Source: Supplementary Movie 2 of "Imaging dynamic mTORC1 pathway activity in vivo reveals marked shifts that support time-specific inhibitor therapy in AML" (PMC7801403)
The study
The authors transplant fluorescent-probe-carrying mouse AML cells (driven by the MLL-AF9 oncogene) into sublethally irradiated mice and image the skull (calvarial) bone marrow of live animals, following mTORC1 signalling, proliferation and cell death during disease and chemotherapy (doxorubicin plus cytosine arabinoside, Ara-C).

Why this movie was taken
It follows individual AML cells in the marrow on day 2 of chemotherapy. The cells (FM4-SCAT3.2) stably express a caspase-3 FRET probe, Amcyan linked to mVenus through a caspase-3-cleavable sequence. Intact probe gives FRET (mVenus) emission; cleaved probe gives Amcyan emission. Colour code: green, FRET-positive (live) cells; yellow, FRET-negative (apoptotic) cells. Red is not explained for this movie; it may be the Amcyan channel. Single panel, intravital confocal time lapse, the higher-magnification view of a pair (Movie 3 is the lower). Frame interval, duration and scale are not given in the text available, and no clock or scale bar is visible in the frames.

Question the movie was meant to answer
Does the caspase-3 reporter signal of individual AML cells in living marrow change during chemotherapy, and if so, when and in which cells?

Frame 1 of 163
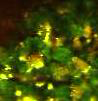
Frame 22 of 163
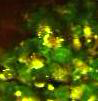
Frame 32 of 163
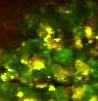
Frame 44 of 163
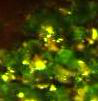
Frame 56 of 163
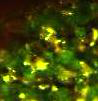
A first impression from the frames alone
The stock of FRET-negative bodies is large but its visible renewal is nearly zero. Seen: many FRET-negative bodies are present at frame 1 and most can be followed to the end, yet no cell clearly converts in place. Inference: in a steady state, the number of dead bodies equals death rate times residence time. Many bodies with almost no new ones need residence times well beyond the movie, a burst of death before imaging, or bodies that are not dying leukemic cells, such as autofluorescent or probe-laden macrophages. Established: efferocytosis in healthy tissue is often quick, so long persistence would suggest clearance overloaded by chemotherapy. Each option changes what the FRET-negative fraction means.

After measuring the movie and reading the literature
Yellow bodies persist, but one cell does convert
In one 2 h 39 min film of leukaemic marrow under chemotherapy, 61 of 93 bright yellow bodies stayed where they were, while only one green cell was found turning yellow, a cell the paper itself plots and about as many as so short a film should show.

The reader proposed that the marrow holds a large stock of FRET-negative (yellow) bodies that is hardly renewed. Half of that holds, for one field in one mouse.

First, what went against it. One cell does convert. Bodies are also lost: 21 of 93 could not be linked to the end, and bright-yellow area at a fixed threshold halves (901 to 413 px), although rescaling for dimming leaves most of it (813). And my search for new bodies gave 0 of 41 while missing the real conversion, so it cannot show that renewal is zero. Decisive tests of identity, a phagocyte marker and probe-free leukaemia, do not exist in this material.

Movie 2 is a crop of Movie 3, whose clock gives about one frame per minute over 2 h 39 min. After drift correction, 72 of 93 yellow bodies were linked to the end and 61 of 93 were within 6 px of where they began; decoy points did so in 2.4% and 1.6%. Persistence of most bodies is seen.

A scan for lasting colour changes left one convincing green cell. Around frame 66 its red rises and green falls with a nearly constant sum, as FRET loss predicts, though an orange neighbour reaches one edge first and no clear blebbing follows. The paper arrows and plots this cell in Supplementary Fig. 5d.

One event is not too few. In Movie 1, nine of 92 long tracks convert, and all nine, checked by eye, go on to bleb or break up. If that rate applied here, about two or three events in the island and one in the crop would be expected (inference). The paper's flow data put apoptosis at its peak on day 2, so stock divided by rate gives no residence time.

What the bodies are is untested. Fifty-one of 90 exceed the green cells' upper-quartile green, which cleavage alone does not predict; condensation, high expression, bleed-through or autofluorescence could. Two clumps remodel inside while three compact bodies do not. One untreated image shows few, but treatment-induced fluorescence is not excluded.

Retention of AML debris by marrow macrophages is known (PMC8884913), as is build-up of FRET-negative cells under chemotherapy in solid tumours (PMC3654962). What remains is a small persistence count, and a caution that a FRET-negative fraction may include past death.

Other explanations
1) Host autofluorescence, drug-induced fluorescence or bleed-through rather than corpses: about 20%. For: red and green correlate 0.85; bright in both channels; intact, probably live bright cells in Movie 1 also show yellow (two of them later convert to red). Against: few in the one untreated image, which does not exclude doxorubicin- or treatment-induced fluorescence. Untested.
2) Clearance overloaded by chemotherapy: about 15%. Persistence fits, but clearance was not compared with an untreated rate. Untested.
3) Tracking or drift artefact: under 5%; decoys reach the end in 2.4% at most.
The remainder is a mixture. For the one converting cell, the rival is an orange neighbour sliding over it. For: the neighbour approaches and the upper-left edge changes first (half-rise 54, against 66 centre and 67 far edge; a check, kymograph); no clear blebbing like the 9 in vitro cells. Against: green falls as red rises with a nearly constant sum. True conversion about 65%.

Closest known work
Nearest opened: PMC8884913 (passages): bone-marrow macrophages clear apoptotic AML cells and bodies by LC3-associated phagocytosis; blocking it makes them accumulate; in culture mCherry bodies taken up at 4 h are reduced by 24 h. Same: AML debris kept in marrow macrophages for hours. Differs: no intravital timing under chemotherapy in the passages read.
PMC3654962 (opened): intravital caspase-3 FRET in tumours on docetaxel; apoptotic fraction 10%, 14%, 70% before, 20 h and 48 h (C26). Same: accumulating apoptotic stock. Differs: solid tumour, no body-by-body residence time in the passages read.
PMC6446728 (opened): intravital MLL-AF9 AML under chemotherapy; motility. PMC7614509 (opened): tingible body macrophages; no clearance time in the passage returned. PMC9619110 (abstract only): autofluorescence marks phagocytic skin macrophages.
Left as new: only a body-by-body persistence count (61 of 93 over about 2.6 h) in one treated marrow field.

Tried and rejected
Loose body follower (82/90 retained): rejected, random sites reached bodies 47.5% of the time.
First linker giving 60 births and 48 ends: fragmentation and gap rules; replaced by one-to-one linking with decoys. Its 8-min survival also dipped to 0.73-0.76 at the early brightness step.
Track search for green-to-yellow births: 0 of 41, but it missed the known conversion.
Two of three ratio-step regions: displacement or overlap on inspection.
Calling the S5d cell purely an overlap artefact: not supported, though its early edge rise is probably the neighbour.
Movie 3 as an independent repeat: it contains Movie 2.
Fixed-threshold yellow area as clearance: mostly follows field dimming.

